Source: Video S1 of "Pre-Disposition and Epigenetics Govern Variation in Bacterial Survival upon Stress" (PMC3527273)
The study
The authors follow single Escherichia coli cells and their descendants by time-lapse microscopy while exposing them to a sub-inhibitory concentration of streptomycin, an antibiotic that targets the ribosome and causes mistranslation. They measure growth and the heat-shock response of individual cells within their lineage.

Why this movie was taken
It is the example of a microcolony grown from one cell on a flat agarose pad (LB medium) containing 3 µg/ml streptomycin; unlike the paper's microfluidic movies, there is no drug-free period on the pad before exposure. The strain derives from wild-type MG1655 and carries a chromosomal yellow fluorescent protein (YFP) gene driven by the ibpAB promoter, a reporter of the RpoH-driven heat-shock response. YFP is shown in green; brighter means more reporter. Single panel, fluorescence only. The printed clock, marked "Strep +", runs from 4 to 252 min, about 4 min per frame. No scale bar is given.

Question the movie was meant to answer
How do growth and heat-shock reporter signal behave in a single cell and its descendants during continuous low-dose streptomycin, and how do related cells compare?

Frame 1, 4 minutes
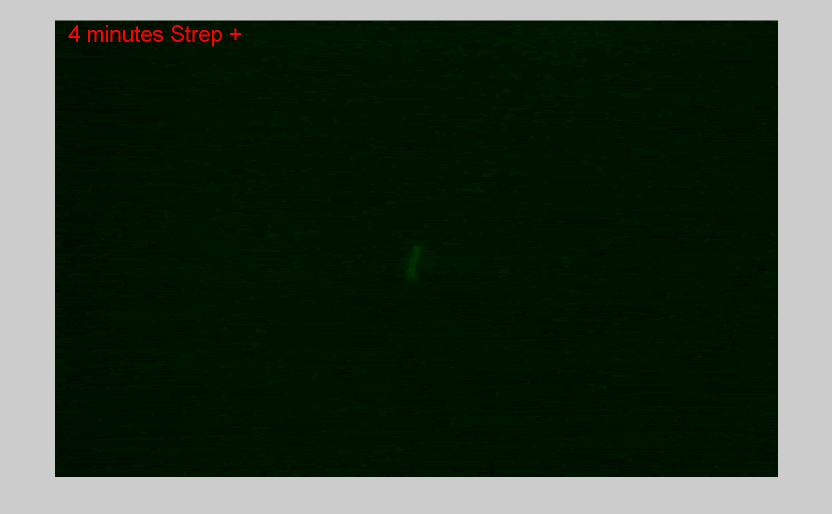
A single E. coli cell is beginning its exposure to streptomycin with its heat-shock response near baseline: one rod stands alone, its ibpAB-YFP signal only just above the background and spread along the whole body, with no constriction resolved.

In a rod like this, ribosomes make the protein that drives elongation, and the cell divides at its middle into two sisters. Streptomycin binds the 30S subunit near its decoding site, so wrong amino acids are accepted and some proteins misfold. From other work, chaperones such as DnaK and GroEL normally hold RpoH inactive and help deliver it to the protease FtsH. Misfolded proteins occupy those chaperones, freeing RpoH to switch on heat-shock genes, including ibpAB, whose small chaperones bind aggregates.

YFP therefore reports that response indirectly. It must be made by the same ribosomes and then mature, and because it is probably stable, its brightness reflects synthesis set against dilution by growth. A bright cell could be strongly induced, slowly growing, or both.

The dim signal probably reflects basal promoter activity, since four minutes leaves little time for drug entry, misfolding and YFP maturation, though with no drug-free period there is no baseline to compare. The experiment asks whether descendants keep growing at this dose, and whether relatives share similar stress and growth.

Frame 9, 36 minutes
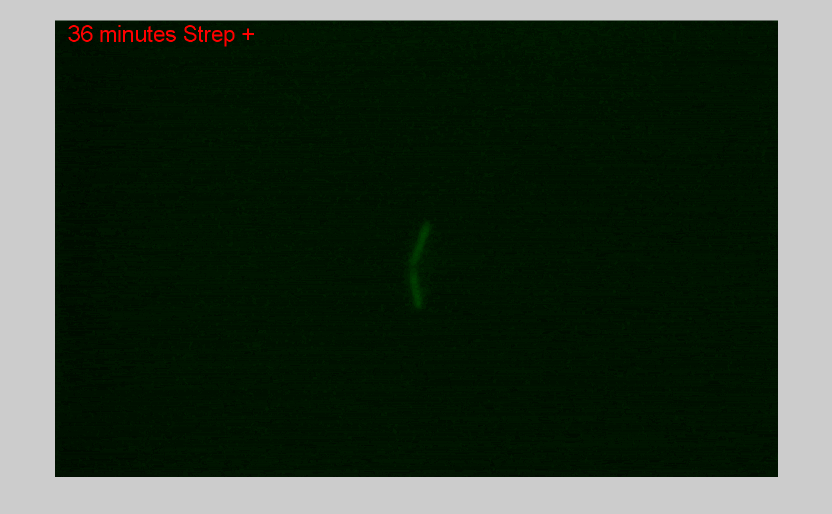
The cell has kept growing through its first half hour on streptomycin and has divided once, so mistranslation at this dose has not stopped ribosomes from making enough working protein for growth and division. The division site begins to show at mid-cell by 12 minutes and is plain by 16, and the two sisters now lie end to end, bent where their new poles meet. Their combined length has grown about 2.4-fold since 4 minutes, a doubling time of roughly 25 minutes. Whether the drug has slowed this cannot be told without a drug-free stretch.

The sisters are similar in length and YFP signal, as expected when one cytoplasm is split evenly. The signal becomes about a third brighter by 16 minutes and then stays level, although sharper focus in the early frames may account for part of that rise. Because growth alone would have diluted the starting YFP by more than half, the cells must be making more, and a level signal means that synthesis is just matching dilution. That could be basal promoter activity or a mild RpoH response; this movie cannot yet separate them.

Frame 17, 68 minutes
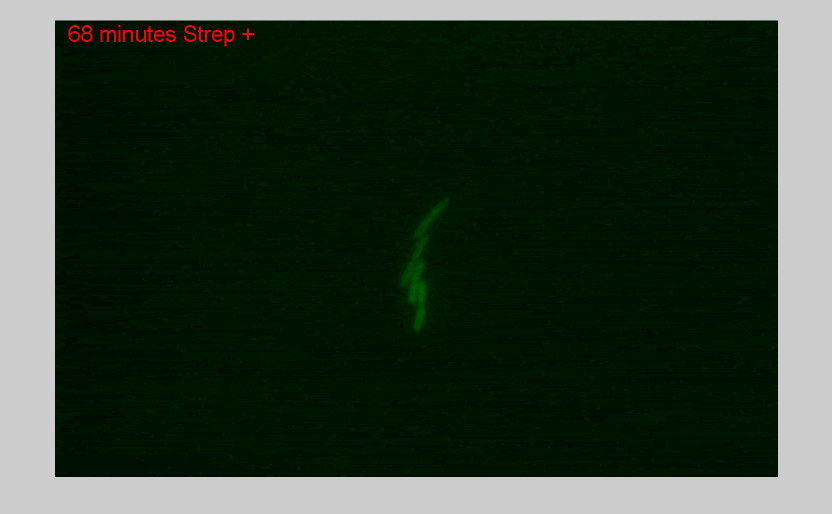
The lineage is still growing and dividing under continuous streptomycin, while its heat-shock reporter begins to rise and its two branches begin to part. The two sisters divide almost together, one showing a mid-cell gap by 44 minutes and the other by 48 to 52, as expected of relatives with a similar inheritance. By 68 minutes at least one of the four granddaughters shows a new gap, though crowding makes an exact count unsafe. Total cell length has slightly more than doubled since 36 minutes, so growth has not clearly slowed. As the inner cells elongate, they slide past one another and the chain buckles into a side-by-side cluster.

The rise belongs mainly to one sister. Her descendants brighten from about 48 minutes onward, and by 68 minutes her exposed end cell is about a third brighter than the other sister's exposed end cell, which has hardly changed. Neither end is overlapped, so glow from neighbours does not explain the difference. Gaining signal through another doubling means synthesis per unit of cell volume has increased in that branch. This fits a mild RpoH response to misfolded protein; adaptation to the pad should have affected both branches alike.

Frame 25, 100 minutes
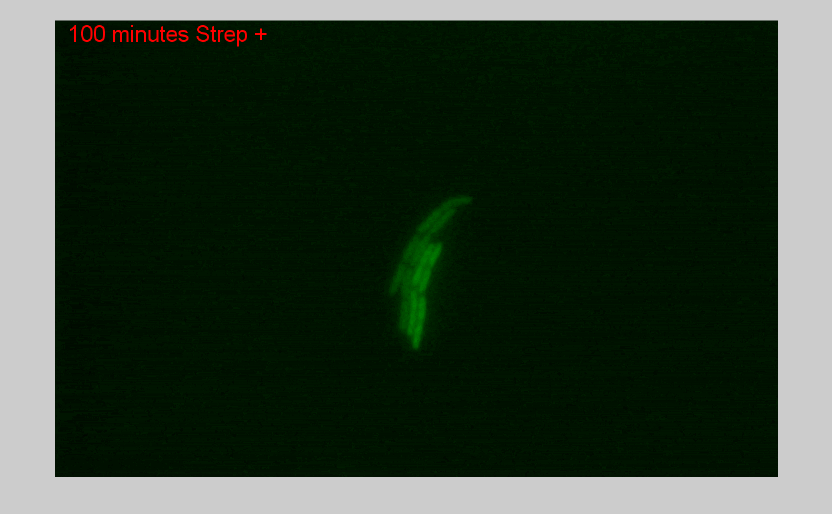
The lineage keeps growing while its branches diverge in heat-shock reporter. Total cell length has roughly doubled again since 68 minutes, and new gaps between cells show continued division, so low-dose streptomycin has not stopped either branch. As they elongate, the cells slide alongside one another into parallel files, thickening the chain into a compact crescent.

YFP in the bright cells rises steadily through the whole interval and outpaces dilution. The bright cells can be followed back: all four rods in the two bright files at about 80 minutes descend from the brighter first sister, and her two daughters' lines lie side by side. The other sister's descendants are dimmer, out to their exposed end cell. One of them has slid down beside the bright files and is only a little brighter than its own relatives while touching much brighter cells, so brightness follows descent more than position. Similar brightness among relatives suggests an inherited state.

The bright branch has also about doubled in length, as fast as the whole colony, so slower dilution does not explain its brightness; it must be making YFP faster. One possible source is uneven drug entry: in other work, mistranslated membrane proteins form irregular channels that let in more aminoglycoside (reviewed in PMC9646598), which could amplify small differences in RpoH activity.

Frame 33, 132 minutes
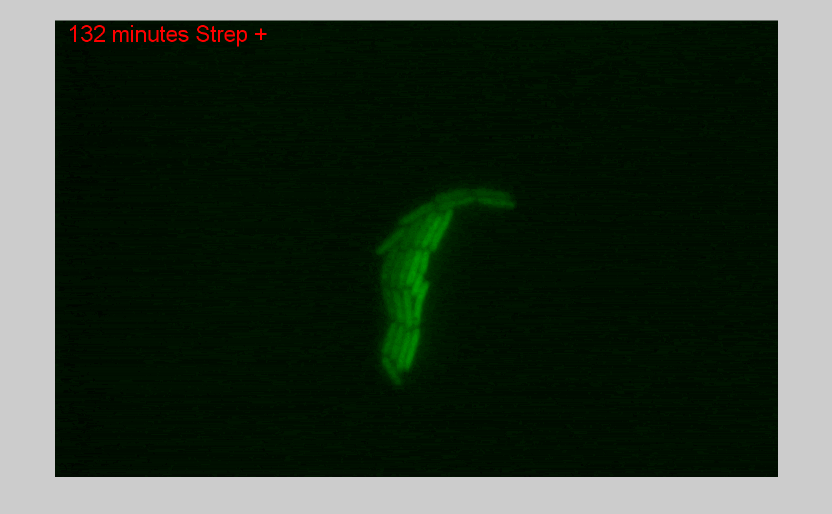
The lineage goes on growing under streptomycin, and the brightness difference between its branches persists while the bright branch now begins to lag in growth. Total cell area has roughly doubled. Dim cells on the outer arm slide alongside one another, then a pair of neighbours shows division gaps almost together by 128 minutes. The bright cells divide too, going from about two rows to four along the colony's inner flank by 112 minutes, so brightness here does not mark arrested growth. But the combined length of the bright branch rises only about 1.6-fold in these 32 minutes, which implies that the dim branch has more than doubled.

The bright cells' YFP is only modestly higher than at 100 minutes, although a dip shared by all cells near 116 minutes, probably in the imaging, hides part of the rise. Holding that level while growing still requires much new YFP, which fits sustained RpoH activity rather than a brief pulse. Because dilution alone would shrink any inherited excess of YFP, the bright cells probably pass on a higher production rate.

Dimmer cells also lie beside bright ones in the lower rows, and they fit the same pedigree: most descend from the dim sister's cell that slid down there and has since divided. They are intermediate in brightness, so the dim branch is not uniform.

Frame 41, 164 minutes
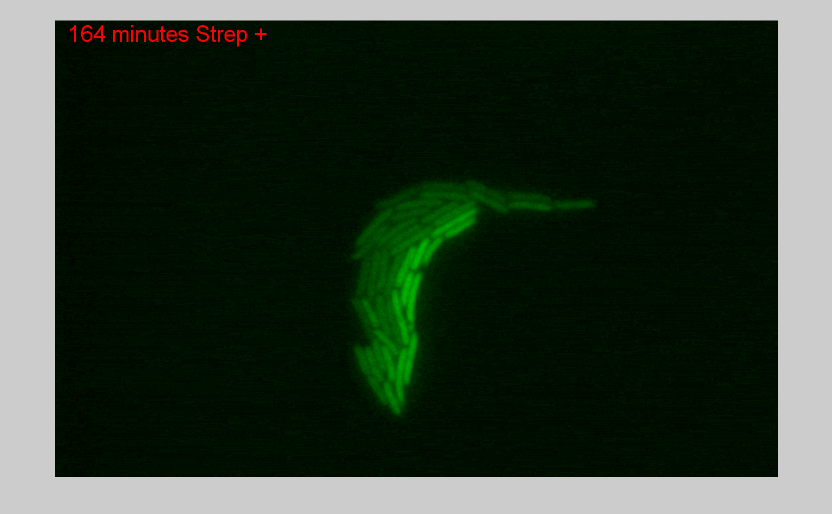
The lineage is still growing and dividing under streptomycin, but its high-reporter cells are now falling well behind its low-reporter cells. Total cell area has nearly doubled, yet nine bright cells that can be followed lengthen together only about 1.4-fold, a doubling time near 70 minutes. One clear division occurs among them, at about 152 minutes, when the upper cell of the innermost file splits into two end-to-end daughters; its long neighbour has not divided since about 112 minutes. Most of the new area is dim cells on the outer, convex side, while the bright cells still form a file only two or three cells wide along the concave flank. The colony also bends further toward that flank, its upper bright cells swinging over, as would happen if the outer side elongated faster; buckling may contribute.

The bright cells gain some YFP, whereas cells of the extended arm stay dim, slightly dimmer than before. Their synthesis barely keeps up with dilution, so their RpoH activity is probably lower despite the same drug. If misfolding is also slowing the bright cells, reduced dilution now helps keep them bright. Cells toward the lower tip are intermediate, suggesting graded rather than two-state stress.

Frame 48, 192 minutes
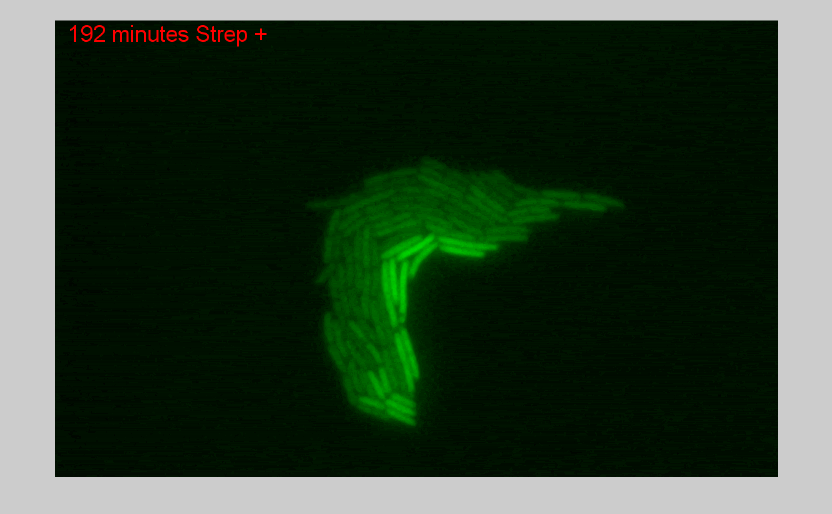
The low-reporter cells are now taking over the microcolony, while its high-reporter cells add much less area, which strengthens the case that strongly induced cells grow more slowly. Dim cells supply most of the expansion, sliding into staggered files that thicken the upper arm. The two bright cells lying side by side at the upper inner edge lengthen by only about 15 and 30 per cent in 28 minutes, while the colony grows 1.85-fold, and neither divides. Crowding does not easily explain this, since they border open agarose. They are not sisters: the outer one's sister is the curved bright cell at its end, and its long neighbour comes from the other daughter of the bright first sister. Slow growth is therefore shared across the branch, not confined to one pair.

The bend sharpens and the bright file kinks, as expected if dim cells push from the outer side. Bright cells gain YFP, whereas most dim cells hold a steady level through nearly a doubling, so their synthesis just balances dilution. A heavier load of misfolded protein could both sustain RpoH and slow growth, but slow growth could itself concentrate YFP. At the lower tip, bright and intermediate cells swing crosswise beside dimmer neighbours, so stress remains graded and local position alone does not set it.

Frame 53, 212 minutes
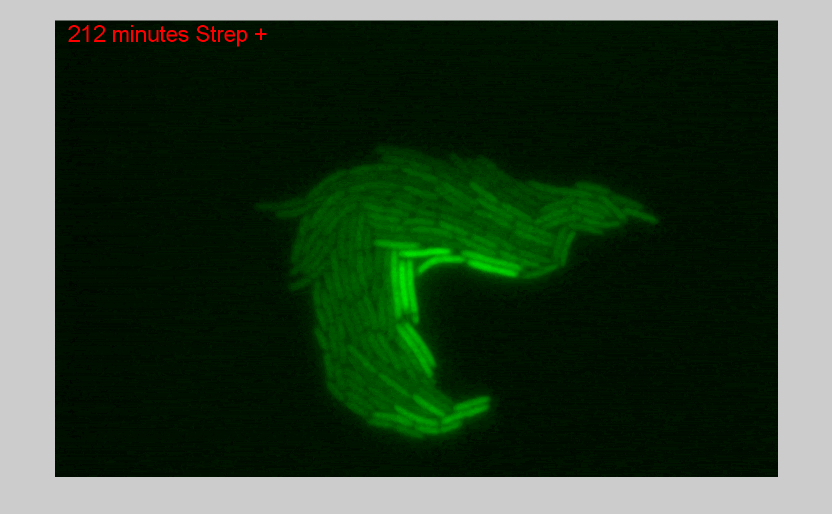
The most strongly induced cells are now close to a growth standstill, while the low-reporter cells keep multiplying around them. Colony area rises about 1.6-fold, nearly all of it from dim cells. The same ten bright cells on the concave side can be followed through the interval without a mid-cell division, and the two at the upper edge lengthen by 1 and 10 per cent in 20 minutes. Dim cells slide past them onto the same open edge, so crowding or location is unlikely to explain their slowness.

One bright cell does constrict in the wrong place: a small rounded body is set off at its lower pole and stays attached. This is probably a minicell, made by a septum placed at the pole. In other E. coli studied with streptomycin, minicells can carry away polar protein aggregates (PMC6147132); whether this one does cannot be seen, and its mother does not recover fast growth.

The colony curls into a hook, as expected if its outer side lengthens while the bright file barely does. Intermediate cells at the lower tip swing inward with it.

The bright cells keep or gain YFP. With so little dilution, this needs only modest synthesis, so their brightness no longer proves strong RpoH activity. Misfolded protein may be limiting their growth, but reporter and growth alone cannot show that.

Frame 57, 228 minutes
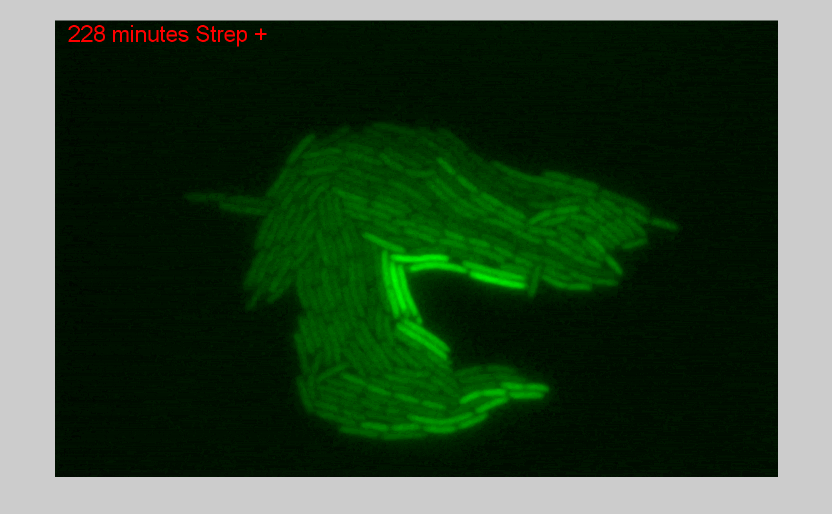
The microcolony now behaves as two growth populations under one streptomycin dose: low-reporter cells expand its area by about half in 16 minutes, while the brightest cells together lengthen by only about 5 per cent, none much above a tenth, and show no clear mid-cell division. That small elongation means near-arrest rather than proven arrest. Neighbours in the bright groups are not identical: the two upper-edge cells were equally bright at 164 minutes, but the one facing open agarose is now about a quarter brighter. As members of two related lines within the bright branch, they share slow growth while drifting apart in reporter.

The intermediate cells at the lower tip still elongate, and gaps suggest division in their files, so growth loss seems graded with reporter level. Dim cells also emerge along that tip's inner side, and their expansion carries it farther into the hook, turning the lower bright pair. In the upper arm, well away from the bright branch, a cell only slightly above its neighbours at 212 minutes brightens and divides by 228, and both daughters stand out. A low-reporter line can therefore raise its reporter late.

The brightest signal still climbs, so YFP synthesis has not stopped in near-arrested cells. One possible explanation is heavy misfolding starving growth of working protein and chaperones; the growing majority apparently keeps that burden manageable.

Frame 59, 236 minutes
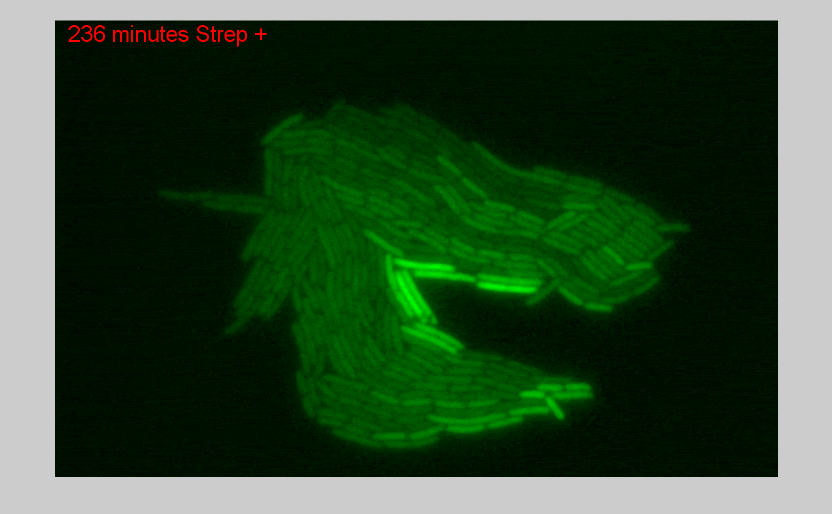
Intermediate-reporter cells are still completing division under streptomycin, so an elevated heat-shock reporter does not by itself stop the cell cycle. At the lower tip, one long cell resolves into two separate rods by 232 minutes. By 236, one of them has swung outward across its file, as expected when elongating neighbours compress a row that has just been broken by a new division site. This supports the graded growth loss suggested earlier. In the upper arm, the two daughters of the recently brightened cell also keep elongating as their reporter rises, and they stay closely matched, as true sisters would if the stressed state were inherited.

The brightest cells again lengthen only slightly, with no clear mid-cell division. Low-reporter cells meanwhile push the lower arm outward and fill in along its inner side, carrying the bright pairs passively. Their continued spread beside near-arrested cells argues against general nutrient exhaustion.

The two side-by-side cells at the right of the upper arm's bright group remain similar in length but unequal in signal. Their lines separated several generations ago, so the difference may have built up through unequal drug load, reporter synthesis or inherited aggregates, though aggregates are not labelled here.

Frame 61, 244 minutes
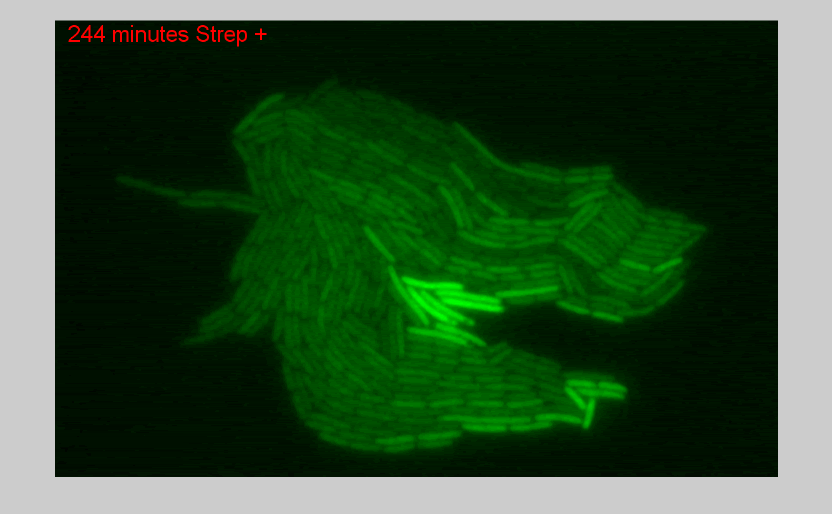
The low-reporter cells' growth is now rearranging the stressed cells: as they expand the colony on its outer sides and along both arms, the hook's inner corner closes and the near-arrested bright cells are swept into one cluster. The brightest cell of the upper arm's right-hand pair slides inward by most of a cell length, leaving its dimmer partner behind and coming to rest beside the bright cell that had lain at its end, which is its true sister from the division near 152 minutes. Its own length barely changes, so this is almost certainly passive transport. Neighbours can be exchanged within minutes, so contact this late says little about kinship unless the cells are followed.

The bright cells now reach the display ceiling in places, and their overlapping glow makes the cluster look brighter; the partner left behind reads about a tenth dimmer once alone. A new burst of RpoH activity need not be inferred. At the lower tip, the two recently separated rods pivot further into a wedge while elongating little, suggesting that pressure from neighbouring files drives the turn.

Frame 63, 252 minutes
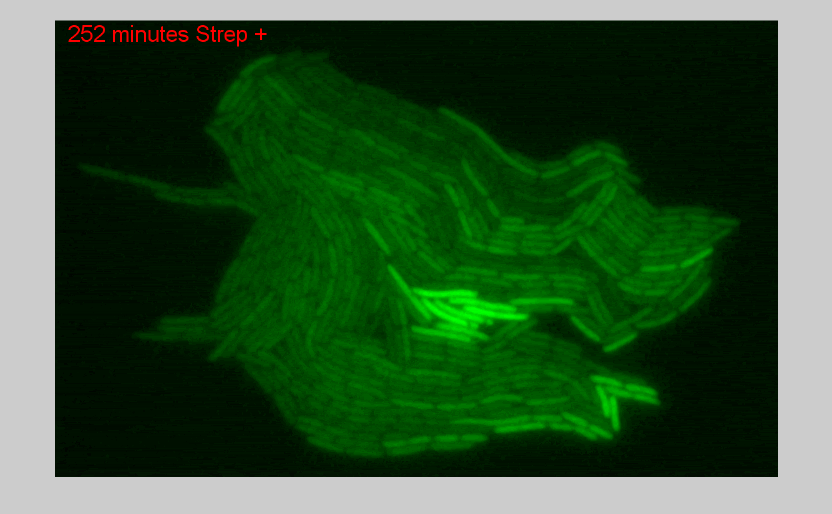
Low-reporter cells keep growing to the end, adding roughly a fifth to colony area in 8 minutes, while the brightest cluster gains very little and shows no clear mid-cell division. The colony as a whole now doubles in about 26 to 28 minutes, as fast as the founder at the start and faster than the 32 to 35 minutes between about 130 and 190, because fast-growing cells have come to outnumber the slow ones. The contrast reaches beyond the brightest cells: the moderately bright partner left beside the cluster barely lengthens, which fits graded growth loss. Two small rounded bodies sit at the poles of bright cells in the cluster, probably minicells.

Growth pressure now folds files of cells. In the upper arm's inner edge, a row buckles at the junction between two modestly brightened sisters. Dim cells from the lower arm pivot up against the bright cluster, nearly sealing the cleft. At the lower tip, the wedge closes, and its two rods swing nearly parallel.

From one founder under one dose, the lineage thus ends with unequal growth and reporter levels, and the brightest, slowest cells belong to one of the first two sisters. Misfolding may slow the bright cells and sustain RpoH, yet once growth has slowed, dilution falls and YFP concentrates; neither misfolding nor drug entry is reported here.

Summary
Ribosomes supply the protein for *E. coli* growth, and streptomycin makes them misread codons. Misfolded products should occupy chaperones and release RpoH, which drives ibpAB-YFP; YFP brightness reflects synthesis set against dilution by growth. One dim founder (4 minutes) showed division by about 16 minutes, and total cell length first doubled in roughly 25 minutes. From about 48 minutes one of the two first sisters' lines brightened, and by 68 minutes its end cell was a third brighter than the other line's. Through 100 minutes this bright branch grew as fast as the colony; it then lagged, growing about 1.6-fold by 132 minutes and 1.4-fold by 164 while the colony doubled or nearly so. By 212–228 minutes about ten brightest cells were near arrest, one with a probable minicell at its pole, while intermediate cells still divided and low-reporter cells multiplied. The low-reporter majority bent the colony into a hook and by 252 minutes had swept the brightest cells into a cluster. Heavier misfolding could slow growth and sustain RpoH, and slow growth would concentrate YFP; neither misfolding nor drug uptake was measured.

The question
The movie answers partly. One founder's descendants, sharing a continuous low dose, become unequal in growth and reporter: low-reporter cells keep multiplying while the brightest nearly stop (192, 228 and 252 minutes). Related cells resemble one another. The first sisters match at 36 minutes, and the brightest cells at 100, 164 and 212 minutes can be followed back to one of them, whereas dim cells touching them come largely from the other. Resemblance is incomplete: the dim branch contains intermediate cells, and two lines within the bright branch drift apart by 228 minutes. This is one family followed by eye, so heritability is not measured. There is no drug-free period here, but in the same study's two microfluidic movies the reporter fell or stayed flat during about two hours without drug and rose severalfold after streptomycin was added, which supports the drug as the cause of induction. It does not show that the drug caused this branch difference.

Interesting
1. Reporter divergence (from about 48 to 68 minutes) precedes growth divergence (after about 100 minutes). Faster synthesis, not slower dilution, must therefore start the difference, and damage may accumulate over generations before limiting growth. Confidence is moderate to high for the order in this one lineage. Test with tracked cells in microfluidic channels, a labelled aggregate marker and a constitutive fluorescent control for dilution.

2. In the dim upper arm, a cell near its neighbours' level at 212 minutes divides by 228, and both daughters brighten by about half or more by 252 while still elongating. Low-reporter lines may enter the stressed state late, perhaps through chance drug uptake or aggregate inheritance, and sisters enter together. Confidence is moderate that the brightening is real and low for its cause. Test by tracing ancestry and pole age, with labelled streptomycin or aggregates.

3. Near-arrested cells set off small rounded bodies at their poles. In other *E. coli*, minicells carry away polar aggregates under streptomycin (PMC6147132). Confidence is moderate that these are minicells and low that they help. Test with labelled aggregates and a membrane dye.

4. The colony curls around its slow cells, suggesting that unequal growth shapes it and gathers stressed cells together. Confidence is moderate, since buckling and adhesion to the pad may contribute. Test with mechanical simulations, and with mixed fast and slow strains without antibiotic.

